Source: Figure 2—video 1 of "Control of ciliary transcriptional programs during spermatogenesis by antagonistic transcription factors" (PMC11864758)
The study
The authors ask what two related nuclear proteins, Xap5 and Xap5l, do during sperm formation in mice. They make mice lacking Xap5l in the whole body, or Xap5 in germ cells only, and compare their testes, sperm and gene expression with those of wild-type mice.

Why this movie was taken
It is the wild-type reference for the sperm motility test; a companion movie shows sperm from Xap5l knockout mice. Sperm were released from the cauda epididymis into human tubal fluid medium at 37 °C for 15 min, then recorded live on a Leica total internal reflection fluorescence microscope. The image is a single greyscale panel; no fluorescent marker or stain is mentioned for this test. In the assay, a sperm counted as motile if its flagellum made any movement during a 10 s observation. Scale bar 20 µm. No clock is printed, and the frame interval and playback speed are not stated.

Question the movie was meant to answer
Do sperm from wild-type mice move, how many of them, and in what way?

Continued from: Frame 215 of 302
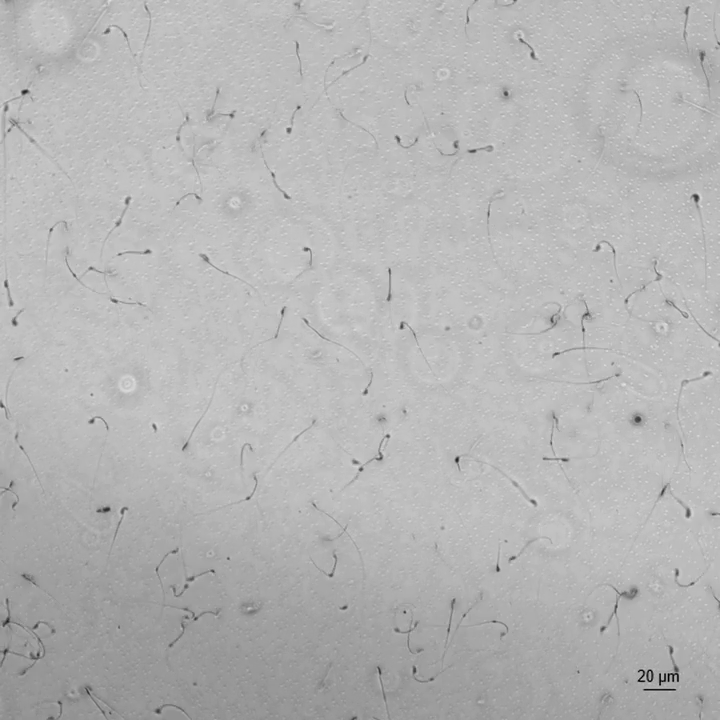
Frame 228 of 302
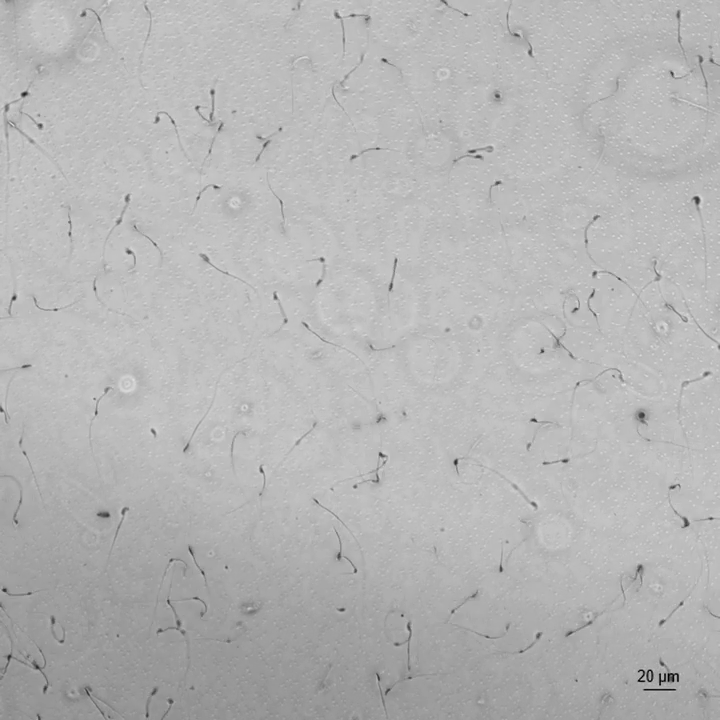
Most wild-type flagella keep beating, and bend reversal is again visible without much travel. Right of centre, what is probably one sperm bows its midpiece to one side, then to the other, while its head stays within about 15 µm and ends near where it began. Opposite bends fit dyneins alternating across the axoneme, so contact with the glass or a neighbour probably limits progress.

The short, rigid-looking cell below it now rocks slightly in both directions, so my earlier statement that it holds its angle was too strong. It does not bend, and an active sperm hooks and extends against it, which favours passive jostling over a weak beat of its own.

Farther down, a swimmer hooks past the straight-tailed cell, which remains in place. The strung pair has almost stopped pivoting, although some loose debris elsewhere keeps creeping by about 3 µm. Pushes from neighbours therefore probably add to slow fluid drift in setting how far the pair swings, and nothing suggests its own axonemes drive it.

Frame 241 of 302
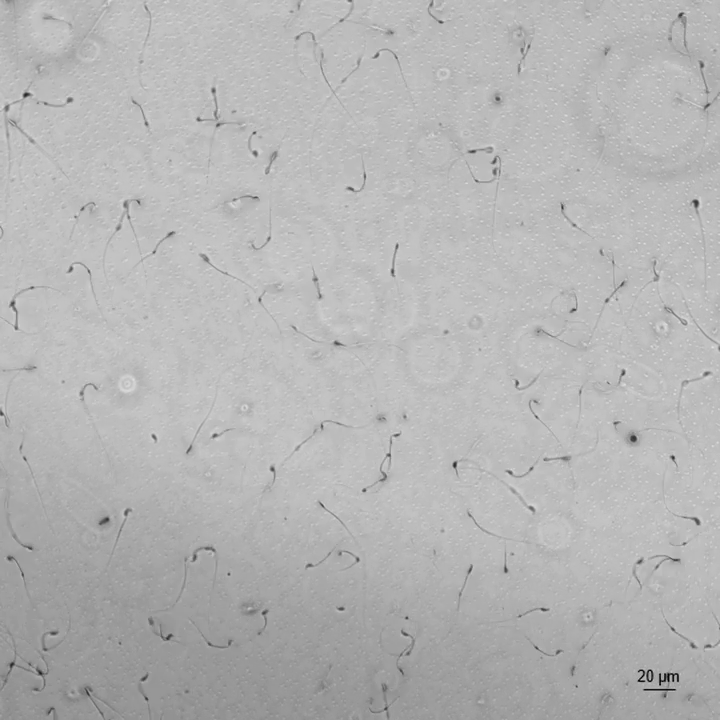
Wild-type sperm put their beat to work on objects around them. Low on the right, an active sperm bends against and partly wraps a dense round body, probably debris or a detached cell, which moves about 15 µm and drifts in and out of focus. Other debris barely shifts, so local pushing, dragging or stirring explains this better than bulk flow. It also shows that a beating flagellum can shift a loose object, which supports passive explanations for earlier small shifts of non-bending sperm.

Nearby, two sperm with heads or midpieces in contact fold, open and fold again while staying within roughly the same area. Their motors keep reshaping the tails, but opposing thrust or attachment probably limits travel.

Beside the straight-tailed cell, what is probably one swimmer unfolds from a hook into a long, shallow curve as its head advances about 25 µm. The straight-tailed cell and strung pair still do not bend, adding to the evidence that they are immotile.

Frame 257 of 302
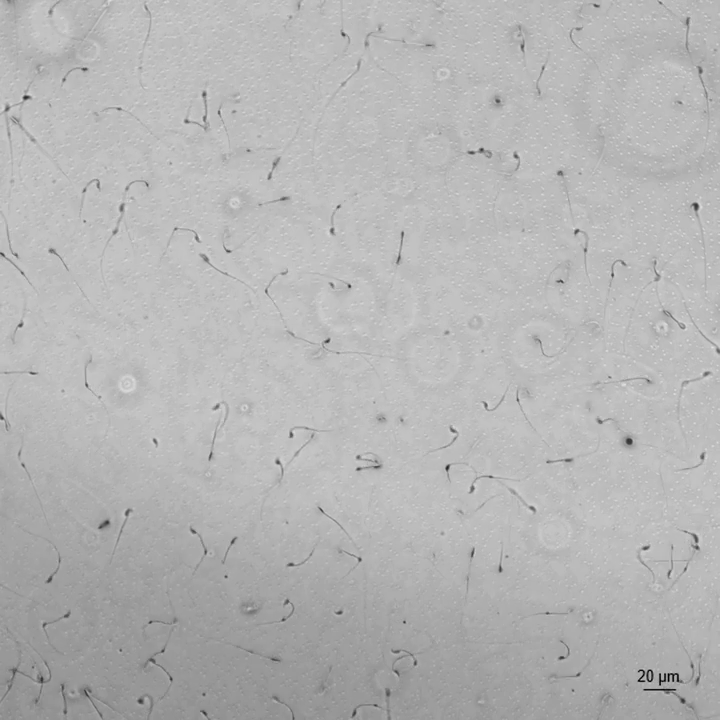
Wild-type sperm now show a range of outputs from the same kind of motor. Just above the centre, what is probably one sperm swings its head from side to side as its midpiece hooks, straightens and hooks again, and the rear of the midpiece advances about 20 µm. Re-bending with net advance again favours activated progressive swimming.

Its neighbour to the right, the stiff hairpin-like sperm, only flexes slightly and creeps about 8 µm. Its beaded, probably folded end leads and its hooked head trails. Nearby debris stays put and loose cells drift the other way, so the cell is propelling itself, probably with its principal piece.

Farther right, a sperm curls its midpiece repeatedly, mostly to the same side, while its head stays within about 10 µm. Adhesion probably holds the head; asymmetric dynein activity could bias the bend, but sparse sampling may miss the opposite stroke.

Left of centre, another swimmer becomes caught on the long-tailed immotile cell and swings it aside by over 10 µm; the cell is loose and does not bend by itself. The strung pair still holds its shape.

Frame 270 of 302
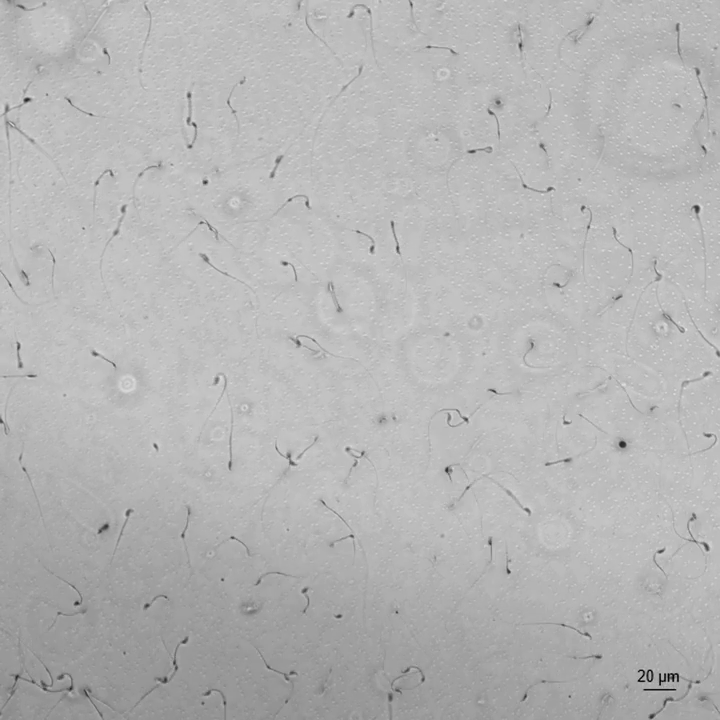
Wild-type sperm keep beating, and the slow hairpin-like swimmer is clearly self-propelled. Just above the centre, it creeps another 7 µm, folded end first, with its midpiece nearly straight, while debris below it stays put. Its trailing, hooked head broadens and narrows in turn, as expected if the cell rolls about its long axis, although a tilt out of focus could look similar.

Farther right, the sperm with the held head keeps curling and opening its midpiece, still toward the same side, and its midpiece begins to swing round the head. In other work, tethered mouse sperm that do not roll spin in a direction set by their one-sided beat (PMC4354980). A real dynein bias is therefore more likely than missed opposite strokes, but this does not establish hyperactivation.

Low on the right, the dark round body shifts only about 4 µm although an active sperm reshapes beside it, so moving it probably needs close contact.

Left of centre, a swimmer caught on the long-tailed immotile cell drags it about 15 µm and turns it, yet that tail forms no waves. The droplet-bearing cell also holds its shape, consistent with lasting immotility.

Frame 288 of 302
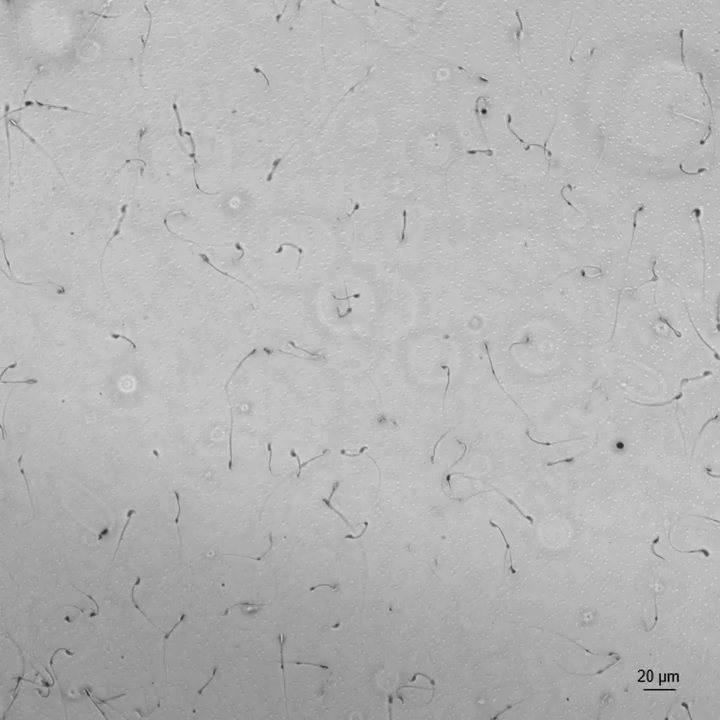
Beating continues in most wild-type sperm, and how far each one travels still depends on what holds it. Left of centre, the recently caught sperm keeps reshaping beside the long-tailed immotile cell. Its midpiece opens from a hook and its head sweeps about 25 µm across, while the dense region's rear stays near the same place. It is not the earlier companion: that sperm had left by frame 173 and the cell lay alone until about frame 241. Two active sperm snagged in turn on one inert tail suggest a sticky or entangling contact, with no failure of either motor.

Right of centre, what is probably one sperm hooks, straightens and hooks again, advancing roughly 25 µm before its midpiece extends. Above it, the sperm with the held head swivels until its midpiece leaves on the opposite side, while the curl keeps the same handedness.

Near the top, a sperm curls around a dark round body, which shifts about 10 µm and comes into focus. This supports the earlier reading that beating flagella move loose objects.

The hairpin-like sperm above centre keeps creeping, fold first, by roughly 8 µm. The strung pair and the droplet-bearing cell left of centre still do not bend.

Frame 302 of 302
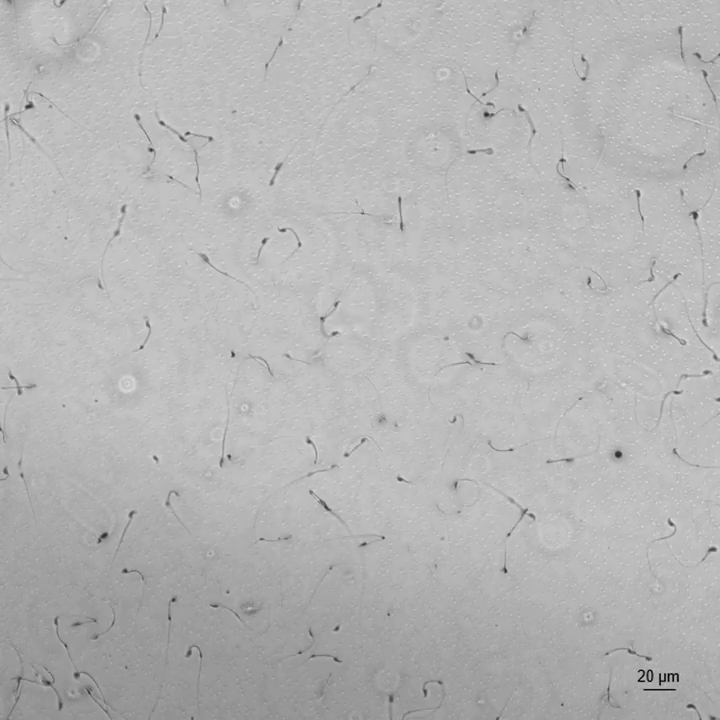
Most wild-type sperm are still beating as the recording ends, which argues against motility being a brief burst after release. Left of and above the centre, what is probably one sperm swings the rear of its midpiece about 20 µm from one side of its head to the other and back, while the head stays within roughly 15 µm. A bend reversal and return fits dyneins alternating across the axoneme, with attachment or drag probably limiting travel.

The slow hairpin-like swimmer creeps another 7 µm or so, nearly straight and with its hooked head trailing. It has covered about 140 µm since the first frame, against the drift of loose cells and specks, which establishes self-propulsion. The strung pair shifts slightly without re-bending while active sperm tangle at its end, consistent with passive displacement.

Overall, wild-type sperm show alternating-bend swimming, beating in place, slow hairpin swimming and an immotile minority. This establishes working flagella, but the sparse sampling and crowding allow no reliable percentage, beat frequency or hyperactivation score, and the knockout comparison needs the companion movie.

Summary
Mature wild-type sperm swim when axonemal dyneins, fuelled by ATP, slide microtubule doublets on alternating sides of the flagellum and send bends tailward. From other work, bicarbonate, cAMP and PKA sustain this beat after release; the movie shows only its mechanical output. No clock is given, so times are frame numbers.

By frame 19 most flagella had reshaped and many heads had moved, while some neighbours stayed put. Swimmers advanced on alternating bends (frames 77, 127), while others beat in place, probably held by glass, debris or neighbours (frames 144, 288, 302). One group near the upper left gathered by frame 90 and loosened by frame 108; another opened out by frame 186, so adhesion was weak or contact brief. One stiff, hairpin-like sperm crept about 140 µm across the recording with its folded end leading. A minority, including the strung pair, never visibly re-bent. The loose ones slid with a slow drift shared by specks of debris, and one was tugged by snagged swimmers (frames 159, 257–270). Most cells in view still beat at frame 302.

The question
The movie answers partly. Wild-type sperm clearly move: bends reverse and heads travel in different directions between frames 1 and 19, and activity continues to frame 302. How they move is fairly clear: alternating-bend progressive swimming (frames 77, 127), beating without travel (144, 228, 288) and slow hairpin swimming (1–302), beside immotile cells (57, 200). How many is answered only as "most". Of the dark structure in a frame, about 10–20% is still in place 60 frames later, debris included, against about 70–75% in the companion knockout movie; this compares one field of each and counts no cells. Every sixth frame repeats the one before, as in a 25-to-30 frames per second conversion, so the file would play for about 10 s, but real-time playback is not established. I therefore give no percentage, speed or beat frequency. Judging the effect of losing Xap5l needs replicate counts.

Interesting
1. Hairpin sperm in a wild-type sample. One sperm moved steadily with a nearly rigid midpiece, its hooked head trailing and a bead at the leading end (frames 1–302); a short immotile cell right of centre has a similar outline. The flagellum is probably folded at a cytoplasmic droplet. In other work, hairpin mouse sperm carry a large droplet, keep only the principal piece beating and move backward, and low osmolarity makes wild-type hairpins commoner (PMC9941515). Moderate confidence in the fold, low in its cause. Droplets alone do not explain weak motility here, because many vigorous swimmers also carry a bead. Test at high magnification with a membrane dye, across osmolarities.

2. One-sided curling. A sperm with a held head curled mainly to one side while its midpiece swivelled roughly half a turn around the head (frames 241–302). Tethered sperm that do not roll spin like this in other work (PMC4354980), so a real beat bias is likely; calcium could set it. Moderate confidence in the bias, low in the cause. Test with high-speed imaging of head-tethered sperm, calcium imaging, and CatSper-null sperm.

3. Reversible clustering. Active sperm gathered and dispersed (frames 90–108, 159–186), perhaps through weak surface adhesion or chance crossings. Loose, reversible attachment of mouse sperm to each other and to surfaces is known (PMC4354980). Moderate confidence that contacts are temporary, low for adhesion. Test by tracking contact times against simulated random crossings, at different densities and albumin levels, with debris removed.

